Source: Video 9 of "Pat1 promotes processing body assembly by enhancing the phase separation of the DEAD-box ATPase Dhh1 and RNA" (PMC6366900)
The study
The authors examine how the proteins Pat1, Dhh1 (a DEAD-box ATPase) and Not1 affect processing bodies (PBs), cytoplasmic mRNA-protein granules without a membrane, in living Saccharomyces cerevisiae and with purified components.

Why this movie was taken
It belongs to a set of three comparing PBs in different strains after cycloheximide, which traps mRNAs on ribosomes and stops new mRNA from reaching PBs. The cells here carry dhh1-DQAD, a catalytically dead Dhh1. They were grown in raffinose, given 2% galactose for 2 h, starved of carbon for 30 min to form PBs, then treated with 50 µg/ml cycloheximide. The single greyscale channel should be Dcp2-mCherry, a PB marker. Wide-field fluorescence, one plane, 5 min between frames, stated to cover 90 min. No clock, scale bar or label is printed. The strain is taken from the caption and file number only; the file has about 24 distinct frames, slightly more than 90 min would need.

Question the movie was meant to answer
What happens over time to the number and brightness of Dcp2-mCherry foci in these cells during cycloheximide treatment?

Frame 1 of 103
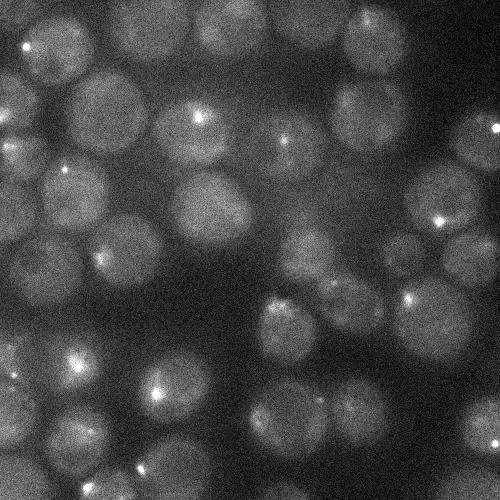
These budding yeast keep the decapping enzyme Dcp2 in two pools, one dissolved in the cytoplasm and one concentrated in processing bodies. Carbon starvation shuts down translation initiation, so mRNAs run off their ribosomes and bind Dhh1, Pat1 and the decapping machinery, and their many weak contacts condense into PBs. In other work, cells with this Dhh1 allele also form Dcp2-positive PBs without stress, so some of these may predate starvation; ATP-bound Dhh1 favours assembly, while ATP hydrolysis, stimulated by Not1, favours PB turnover (PMC5096884). Dhh1-DQAD should bind ATP and RNA but not complete that cycle. Cycloheximide holds mRNAs on ribosomes and cuts off new supply, so the movie asks whether existing PBs can dissolve without Dhh1's ATPase.

At the start, PBs are already assembled: roughly half of the cells show a compact Dcp2-mCherry focus, usually a single one and often near the cell edge, much brighter than the surrounding cytoplasm. Other cells hold faint or blurred foci, or none, though one focal plane will miss some. The even haze inside every cell is probably mostly soluble Dcp2 plus autofluorescence, so a reserve likely remains outside PBs. One frame cannot show whether these PBs are stable or exchanging material.

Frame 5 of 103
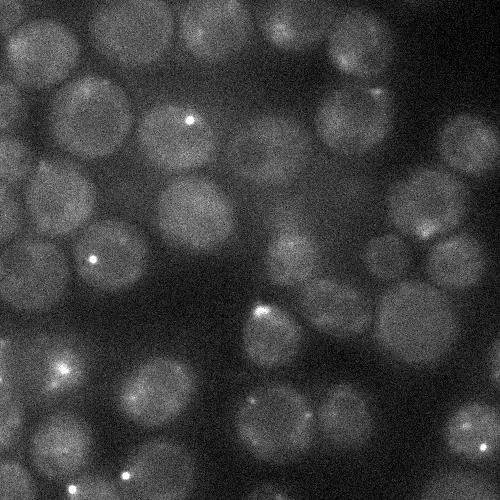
PBs are mobile within these cells, and over this single 5 min step their visible population reshuffles and thins, from about 24 distinct foci to 14. Several cells that held a bright Dcp2-mCherry focus now show a much weaker one or none, while compact foci persist in others. In one cell a blurred focus has become a sharp point, and two cells along the upper edge now show diffuse bright patches where they had little.

Changes in both directions suggest that some of this is PBs drifting through the single focal plane, since a PB moving out of plane looks like one that has dissolved. The cell outlines stay equally sharp, so a focus shift of the whole field is unlikely. Part of the fall is therefore probably real loss: cycloheximide has cut the mRNA supply, and other routes of mRNA release or decay could work without Dhh1's ATPase. The cytoplasmic haze drops by only about 4%, so bleaching is an unlikely main cause. The PBs that remain bright show no uniform, rapid dissolution; whether the missing ones return will help separate movement from loss.

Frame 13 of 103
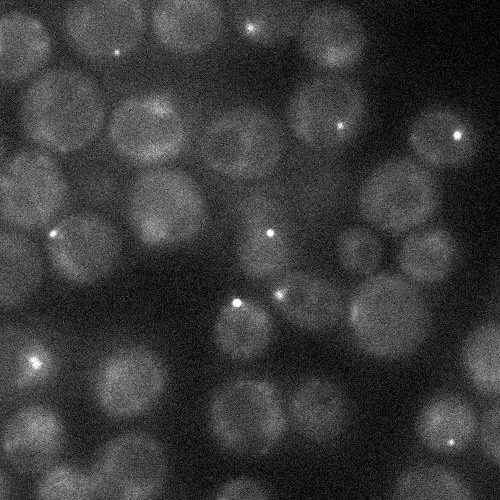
The brightest PBs mostly persist and move around inside the cells, with no wholesale dissolving. Over two 5 min steps, one cell loses its bright Dcp2-mCherry focus and then shows one again at its edge, so that disappearance was most likely a PB leaving the focal plane. In a few cells, diffuse patches give way to sharp, bright foci, as expected when a PB drifts into focus. The reverse happens too: one long-lasting focus gives way to a blurred patch, and two neighbouring cells lose theirs, which could be movement or real dissolution.

The most intense foci recover from about six to eleven, then nine, so part of the thinning I noted earlier was sampling by a single plane. The count of all distinct foci does not recover, going 14, 15, then 11, so a slow loss may run beneath the movement. New assembly is unlikely, because cycloheximide limits the mRNA supply, but it is not excluded. An elongated focus in one cell has become a single round spot, possibly by fusion or reorientation. In the companion wild-type movie no comparably strong focus is left by 10 min, so this persistence fits Dhh1-DQAD slowing RNA release.

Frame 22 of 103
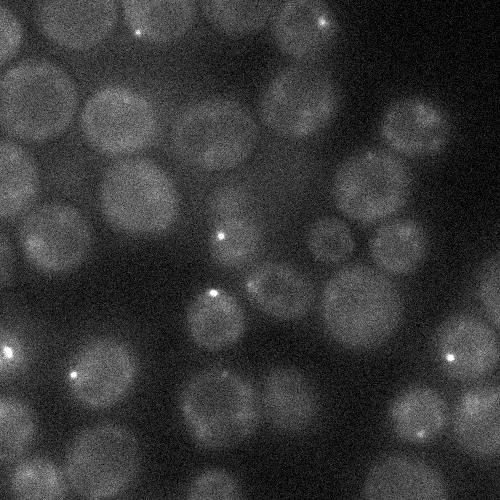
The cells still hold compact, bright PBs after roughly 20-25 min of cycloheximide, although different cells show them. At the first step most bright Dcp2-mCherry foci stay put, while a few small ones fade. The focus that had rounded up is elongated at this step and round again at the next, which fits an elongated PB or a close pair turning better than fusion. At the second step, sharp foci appear in four cells, and two long-lasting bright foci give way to soft patches. The cells are displaced together at that step but their outlines stay as sharp, so these changes are better explained by PBs moving within cells than by a change of focus.

A PB that appears at full brightness when new mRNA supply is blocked most likely came into view already assembled, though growth within 5 min is not excluded. The soft patches fit PBs now lying outside the plane. In one small cell, the focus moves from one side to the other without obvious dimming, which fits a mobile, intact PB.

Distinct foci now number about nine against 11 at the start of this interval, and two foci are weaker, so slow loss continues beneath the movement. The brightest PBs resist it, as expected if Dhh1-DQAD releases its RNA poorly.

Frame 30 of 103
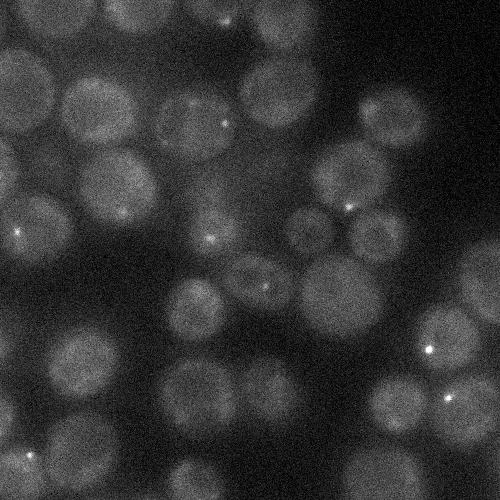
These cells still keep PBs about 30-35 min into cycloheximide, and their continued movement explains much of the turnover. The clearest case is a cell near the right-hand edge of the group: its bright Dcp2-mCherry focus softens to a patch, then returns just as sharp and bright at nearly the same place. Dissolution and full rebuilding within two 5 min steps is unlikely with new mRNA supply blocked, so this PB probably left the focal plane and came back. In two other cells, soft patches likewise sharpen into foci, while a large round cell shows a bright PB for only one frame.

Some loss may be occurring too. Two cells that held very bright foci show none in either later frame, and the PB in the central small cell moves across it and becomes dimmer and broader. Fewer foci are now intensely bright, although weaker ones appear elsewhere. PBs are therefore not dissolving wholesale, as expected if Dhh1-DQAD retains RNA, but slow shrinkage remains possible.

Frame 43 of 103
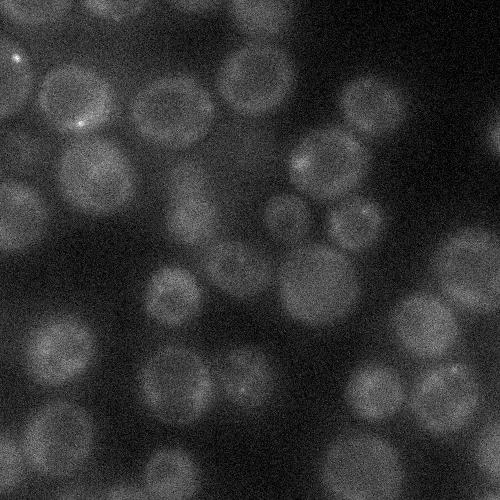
These cells now show far fewer bright PBs, so gradual dissolution or shrinkage has become the likelier reading, although PBs have not vanished. The drop is abrupt. At the first of three 5 min steps, two long-lived Dcp2-mCherry foci persist and new sharp ones appear in two cells at the lower left. At the second step, all of these are lost together, leaving mostly small, weak foci. A shared focal change explains this poorly, because the cell outlines stay equally sharp and several of the weak foci are themselves crisp points. At the third step, two neighbouring cells at the upper left show compact foci and the large upper-right cell shows a soft patch, so at least some PBs survive to nominally 50 min.

Few of the lost foci have returned, distinct foci having fallen from about nine to two, and the nearly constant cytoplasmic haze argues against bleaching. The earlier balance of gains and losses no longer holds. With only a few PBs involved, their simultaneous loss may partly be chance movement out of the plane. Dhh1-DQAD may slow RNA release without preventing it, with mRNA decay or other remodelling factors probably eroding PBs; later frames must show whether bright foci recover.

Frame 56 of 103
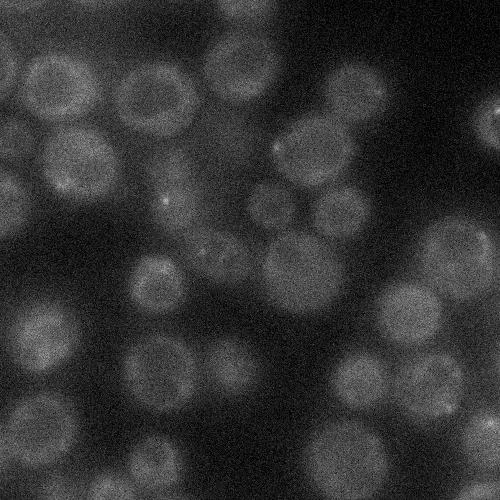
The PBs now survive mostly as small, weak foci, which makes gradual shrinkage likelier than it was at 50 min. Over three more 5 min steps, the cells show several sharp Dcp2-mCherry foci, but few are intense and most last a single frame. The lower-right cell is clearest: its bright PB blurs to a patch, then returns near the same site, compact but much weaker. Blurring and return suggest movement through the focal plane, while the weaker return fits either incomplete refocusing or lost material. The large upper-right cell likewise loses its patch, then shows a small focus at the same edge.

The bright population has not recovered by nominally 65 min, so movement through the plane alone no longer explains its loss well. Smaller PBs probably also diffuse faster and leave the plane more readily. Dhh1-DQAD may therefore slow disassembly without blocking it, with mRNA decay or another RNA-release route eroding PBs. Only the other strains can show how much it slows.

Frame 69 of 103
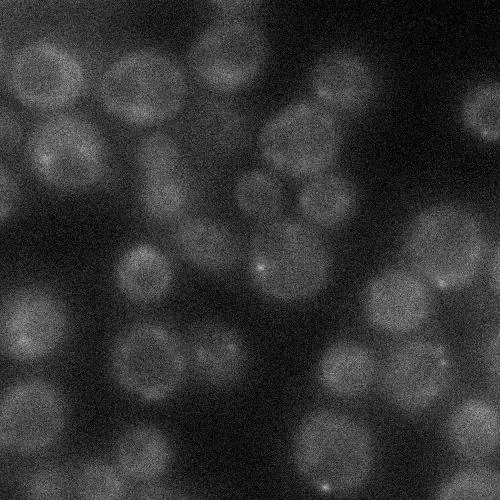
Some cells still hold large, intense PBs at nominally 70-75 min of cycloheximide, so loss is uneven from cell to cell. A round cell beside the large right-hand cell shows no Dcp2-mCherry focus at first, then a compact bright one at its margin. Five minutes later that focus lies further along the margin and is at least as bright, almost matching the strongest foci at the start of treatment, and at the next step it is gone. With new mRNA supply blocked, a PB drifting into and out of the focal plane explains this better than rapid assembly and dissolution, though its final disappearance could be real.

By the last frame, nominally 80 min, the large central cell and the large bottom cell each show a sharp focus they lacked before. These are exceptions: only one to four distinct foci are visible at any step, and most are faint. Probably Dhh1-DQAD keeps some PBs intact while others shrink, but sparse single-plane sampling cannot give a reliable rate.

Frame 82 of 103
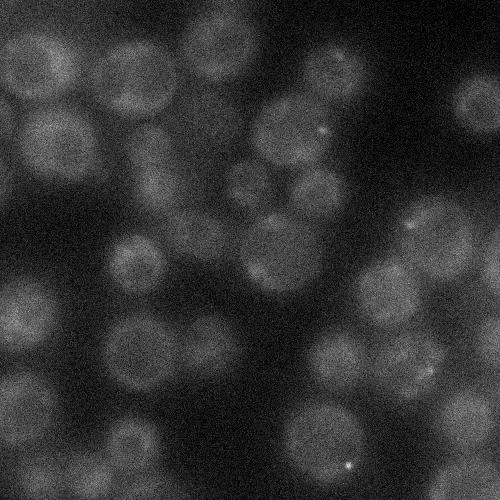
A few surviving PBs are still bright at nominally 85-95 min, while moving enough that a single plane catches them only intermittently. In the large bottom cell, the Dcp2-mCherry focus at the margin vanishes for one 5 min step, returns further along the edge, then becomes sharper and slightly brighter. With new mRNA supply blocked, the same PB leaving and re-entering focus is likelier than dissolution and rebuilding. Uptake of soluble Dcp2 is a weaker explanation, because Dcp2 hardly exchanges in PBs after photobleaching, in this mutant as in wild type (PMC5096884). The large right-hand cell shows foci along its lower margin, then a soft patch at the opposite side that sharpens, which could be one mobile PB or two.

Other cells show apparent losses: the central cell's bright focus disappears and only a soft patch later appears near that site, and the upper-left cell's focus does not return. Distinct foci remain sparse, one to four per step, so this supports a resistant fraction alongside gradual loss. Dhh1-DQAD probably favours that persistence by failing to release RNA.

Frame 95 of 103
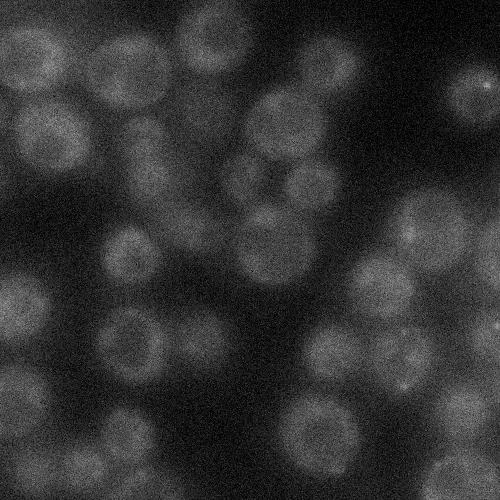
The surviving PBs remain highly mobile but become sparser and weaker over three 5 min steps, to nominally 110 min. In the large bottom cell, the intense Dcp2-mCherry focus is followed by dimmer ones at the opposite margin and then the upper edge, ending as only a faint patch. This may be one PB roaming and leaving focus, or several PBs sampled in turn, so the dimming is not proof of shrinkage.

The round cell just above it shows two small foci at once, so this cell holds multiple PBs. The large right-hand cell loses its focus for one frame, then shows a soft patch at the same site, as expected for movement through the plane. The upper-central cell's focus shifts along the margin and does not return, while a cell at the far upper right newly reveals one.

Distinct foci fall from about six to one over these steps, though such small counts swing with PB movement. Slow loss with a persistent remnant fits best: Dhh1-DQAD probably delays RNA release, while decay or another route gradually erodes PBs.

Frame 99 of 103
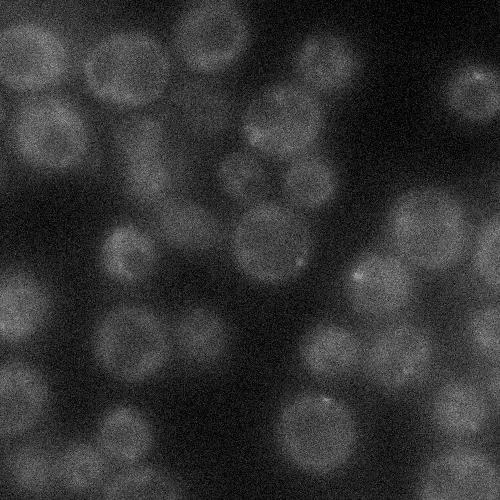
PBs persist in several cells at the end of the treatment, nominally about 115 min, and this single 5 min step again shows which cells hold them changing. The upper-central cell, whose Dcp2-mCherry focus I described as not returning, now has a soft patch at its lower margin, so that loss was at least partly a matter of focal plane. The round cell beside the large right-hand cell shows a compact focus at its margin. The large central cell loses its patch at the top while a small point appears on the opposite side, and the bottom cell trades its faint lower patch for a small focus at its upper edge. Either could be one PB moving or two sampled in turn.

Meanwhile the far upper-right cell's sharp focus dims, and the cell below the round one keeps only weak spots.

With new mRNA supply blocked, drift of surviving PBs explains these gains better than new assembly. The foci remain few and mostly weak, fitting slow, incomplete loss that Dhh1-DQAD probably delays.

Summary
PBs form when starved cells stop initiating translation and released mRNAs condense with Dhh1, Pat1 and decapping proteins; dhh1-DQAD cells also form them without stress (PMC5096884). In other work, Dhh1's ATPase lets PBs turn over. Cycloheximide blocks new mRNA supply, so persistence depends mainly on how fast PBs lose material.

At the start, roughly half the cells hold a Dcp2-mCherry focus. Distinct foci fall quickly at first, hold at about nine from 20 to 35 min, and drop to about two by 50 min. Occasional bright PBs still appear at about 70-75 and 90-95 min, and small foci or soft patches remain in a few cells at the end. Times assume 5 min steps, which gives 115 min for 24 images against the stated 90.

PBs move in and out of the single plane throughout, so many individual disappearances are not dissolution. The lasting fall is nevertheless real: it occurs among the cells that stay in view, and their outlines stay equally sharp through the main decline. The haze falls by about 16%, mostly in the first 35 min, too little for bleaching to explain the loss.

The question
Foci decline in number and brightness but do not disappear. Distinct foci go from about 24 to 14 at 5 min, 9 at 25 min and 2 at 50 min, then vary between one and six. In the area kept in view throughout, they go from 13 to 5 at 25 min, then between none and three from 50 min. The brightest foci saturate early, so the fall in brightness is underestimated.

The companion movies, counted the same way, lose PBs faster. Wild-type cells go from 12 to 4 at 5 min and none at 10 min. Pat1-overexpressing cells go from about 70 to 16 at 15 min and one at 35 min. At 15 min dhh1-DQAD keeps nearly half of its starting foci, Pat1-overexpressing cells about a quarter and wild type none. This supports slower, incomplete disassembly without Dhh1's ATPase. Published z-stack counts of Dhh1-GFP foci agree in order, with about 60% lost at 20 min in wild type and 80 min in DQAD (PMC5096884). One field per strain, one plane and different starting brightness prevent a reliable rate.

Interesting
1. PBs are lost unevenly: some cells keep a sharp focus at 70-95 min while neighbours show none. Starting PB size or Dhh1-DQAD level may set survival. Confidence is low to moderate, given one plane. Z-stacks tracking whole cells, with Dhh1 tagged as well, would test this.

2. Weak foci outlast most bright ones, and one cell shows two small foci late on. PBs could shrink to a protein-rich core or fragment as RNA leaves. Dcp2 hardly exchanges in PBs after photobleaching (PMC5096884), which fits a resident core. Confidence is low, because defocus also weakens foci. Frequent z-stacks would reveal splitting, while RNA FISH would test RNA content.

3. Several cells show a ring of haze around a darker centre, probably a large vacuole that could confine PBs to peripheral cytoplasm. Many foci do look marginal, but about 60% lie in the outer half of the cell's area, little more than chance, so confidence in a peripheral bias is low. A vacuolar membrane marker and three-dimensional tracking would test this.

